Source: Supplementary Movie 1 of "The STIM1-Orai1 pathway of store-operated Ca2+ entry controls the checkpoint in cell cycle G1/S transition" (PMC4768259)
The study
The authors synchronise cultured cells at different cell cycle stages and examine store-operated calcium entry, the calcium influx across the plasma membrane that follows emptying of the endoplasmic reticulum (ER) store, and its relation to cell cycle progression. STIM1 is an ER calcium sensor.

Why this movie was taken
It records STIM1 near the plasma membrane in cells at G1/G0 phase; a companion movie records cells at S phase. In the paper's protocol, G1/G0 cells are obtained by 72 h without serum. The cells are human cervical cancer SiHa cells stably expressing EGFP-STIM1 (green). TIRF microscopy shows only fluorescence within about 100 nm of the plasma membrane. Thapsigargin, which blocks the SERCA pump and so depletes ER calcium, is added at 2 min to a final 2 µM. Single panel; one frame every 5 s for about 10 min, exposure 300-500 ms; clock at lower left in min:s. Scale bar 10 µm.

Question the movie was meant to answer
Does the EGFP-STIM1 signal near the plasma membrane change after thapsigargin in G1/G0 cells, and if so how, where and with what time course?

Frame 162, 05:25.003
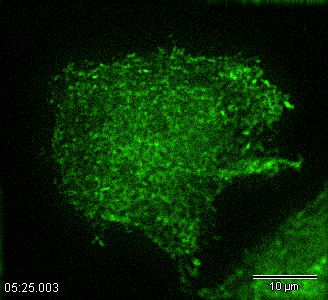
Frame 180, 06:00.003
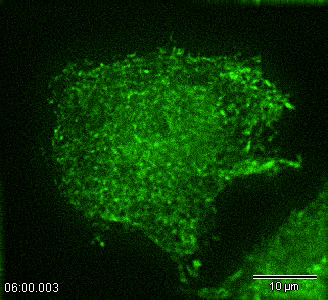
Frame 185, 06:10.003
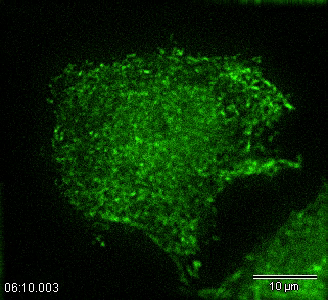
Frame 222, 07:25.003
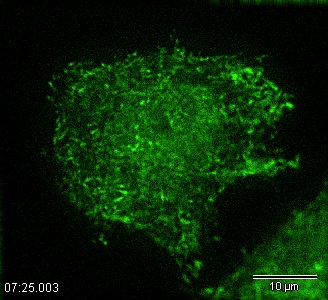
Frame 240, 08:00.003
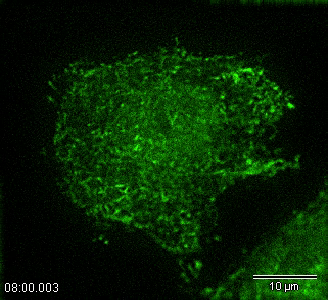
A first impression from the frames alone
A rounded zone, possibly under the nucleus, resists STIM1 clustering and has a sharp border. The notes describe a mesh that persists under the centre as a general centre-to-edge gradient. From about 05:20, and more clearly after 07:20, the smooth area looks like a bounded, rounded domain: the cytoplasm toward the upper lobe turns dark with isolated spots, and an arc-shaped rod lies along the domain's upper border late in the movie. A horizontal edge near that upper border is already faintly visible before the drug, so the domain may predate the response. Inference: this could be the footprint of the nucleus, where the nucleus leaves little room for cortical ER and the smooth glow comes partly from deeper STIM1 in the nuclear envelope and surrounding ER. If so, whole-cell averages understate the response in membrane where junctions can form, and nuclear shape or cell spreading could contribute to apparent differences between cell cycle phases.

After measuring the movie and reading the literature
Central glow partly masks STIM1 clusters after thapsigargin
In the one cell filmed, a rounded, evenly bright zone under the middle was there before the drug; STIM1 clusters do form inside it, somewhat fewer than around it later on, and most of its smooth look comes from extra background glow.

STIM1 reports an empty calcium store by clustering where the endoplasmic reticulum (ER) meets the cell membrane. The first reader saw a rounded central area that seemed to resist this and suggested that the nucleus lies above it. That identity cannot be tested here: neither movie has a nuclear marker or a change of TIRF depth.

The area itself is real in the one G1/G0 cell filmed: about 194 µm², some 16 µm across. It is not made by thapsigargin. Before the drug its outline is already 1.34 times brighter inside than just outside, more than for all 151 shifted copies; late the ratio is 1.42, within the top 5%. The border is sharp on the upper side only, and narrows there from 0.53 to 0.28 µm; on the right it stays near 1 µm. A continuous bright arc appears inside the upper right border only at 560-600 s.

The resistance is partial. By a measure that smooth glow cannot alter, the smoothest, upper right part clusters as much as the surrounding ring up to about 5 min (14.6 and 14.8), then falls behind. Averaged over 300-380 s the whole zone is already lower, 121 against 166, but not clearly so (6 of 8 sectors, p=0.11). Late it is 77 against 139, again 6 of 8 sectors, p=0.039; other outlines give p from 0.008 to 0.25. Against resistance, two sectors go the other way, the lower left of the zone clusters strongly, and some cytoplasm outside gains as little. Brightness alone would account for about three quarters of the zone's relative smoothness.

In the single S-phase cell a central glow is also present before the drug, yet clusters form there as much as at its upper periphery, and most densely in the glow's upper half. The resistance thus repeats in 0 of 1.

A nuclear footprint fits the size, shape and position, and Fig. S8 shows bright perinuclear STIM1. A perinuclear ER sheet fits about as well. The glow's rise is uninformative because the neighbouring cell shares it. Fig. 6A and S14 show STIM1 around nuclei, in confocal images of fibroblasts.

Fig. 3A prints this cell, but no zone or regional analysis is described. The nearest paper opened, PMC11236710, links uneven ER-membrane contacts to ER form. What remains is a modest caution: mean intensity rises about 1.3-fold in the zone and 1.5- to 1.6-fold at the far periphery, so in this cell a whole-cell average understates the peripheral response.

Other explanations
(1) Dense perinuclear ER sheets near the membrane rather than the nuclear envelope: fits a smooth bright zone and the broad right border; about 30%. (2) Little room for ER-membrane junctions under the nucleus: for, lower late gain (77 against 139) and a lower peak mean (121 against 166); against, 2 of 8 sectors reversed, clusters in the lower left, p up to 0.25 with other outlines, and the S cell's lower glow rising from 7.0 to about 23, like its upper periphery, 9.3 to about 23; about 20% as a partial effect, under 5% as full exclusion. Can hold together with a nuclear footprint. (3) Uneven illumination or closer adhesion: a broad beam would not give a sub-micrometre upper border; adhesion not testable; about 10%. (4) Compression or resampling: a 2-pixel comb and faint straight edges exist, no 16-pixel block signature, zone persists in multi-frame means; under 5%. (5) Focus change at the thick centre lowering late cluster amplitude: the upper border gets no wider late, which argues against it, but it is not excluded.

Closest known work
Nearest opened: PMC11236710 (passages): migrating RPE-1 cells have a back-front gradient of ER-membrane contacts tied to flat, often perinuclear ER sheets; same: contacts uneven and linked to ER form; differs: no STIM1 zone after thapsigargin in the passages read. Left as new: only a measured case of a pre-existing central glow lowering the contrast of STIM1 clusters in one cell. Also opened in passages: PMC4768259 (source; same cell in Fig. 3A, zone not described); PMC4785603 (more junctions at the leading edge of PANC-1 cells); PMC5069484 (TIRF map of ER-membrane distance, a possible test); PMC8602801 (super-resolution STIM1, no such zone found); PMC5823543 (distinct contact sites, no such zone found). Abstract opening only: PMC2887489 (rough ER and STIM1 puncta in acinar cells, an analogy). Eight searches; absence from them is weak evidence.

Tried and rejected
Border created by the drug: rejected, step present before. Border position by steepest radial slope: too noisy. Plain centre-to-edge gradient: outside blocks show no relation of late gain to depth (rho -0.03); blocks deeper than 6 µm outside gain 135 against 46 inside, n=15, p=0.006, not independent. Equal clustering inside and outside at the peak, as I first read it: narrowed, it holds for the smooth upper right part up to about 5 min, not for the 300-380 s means of the whole zone. Rise of the glow as a sign of depth: rejected, shared with the neighbouring cell. Automatic outline in the S cell: no clean zone, so hand-placed boxes. Neighbouring G1/G0 cell as a second case: its cluster amplitude rises from about 6 to 10, but too little of it is in view for a zone.

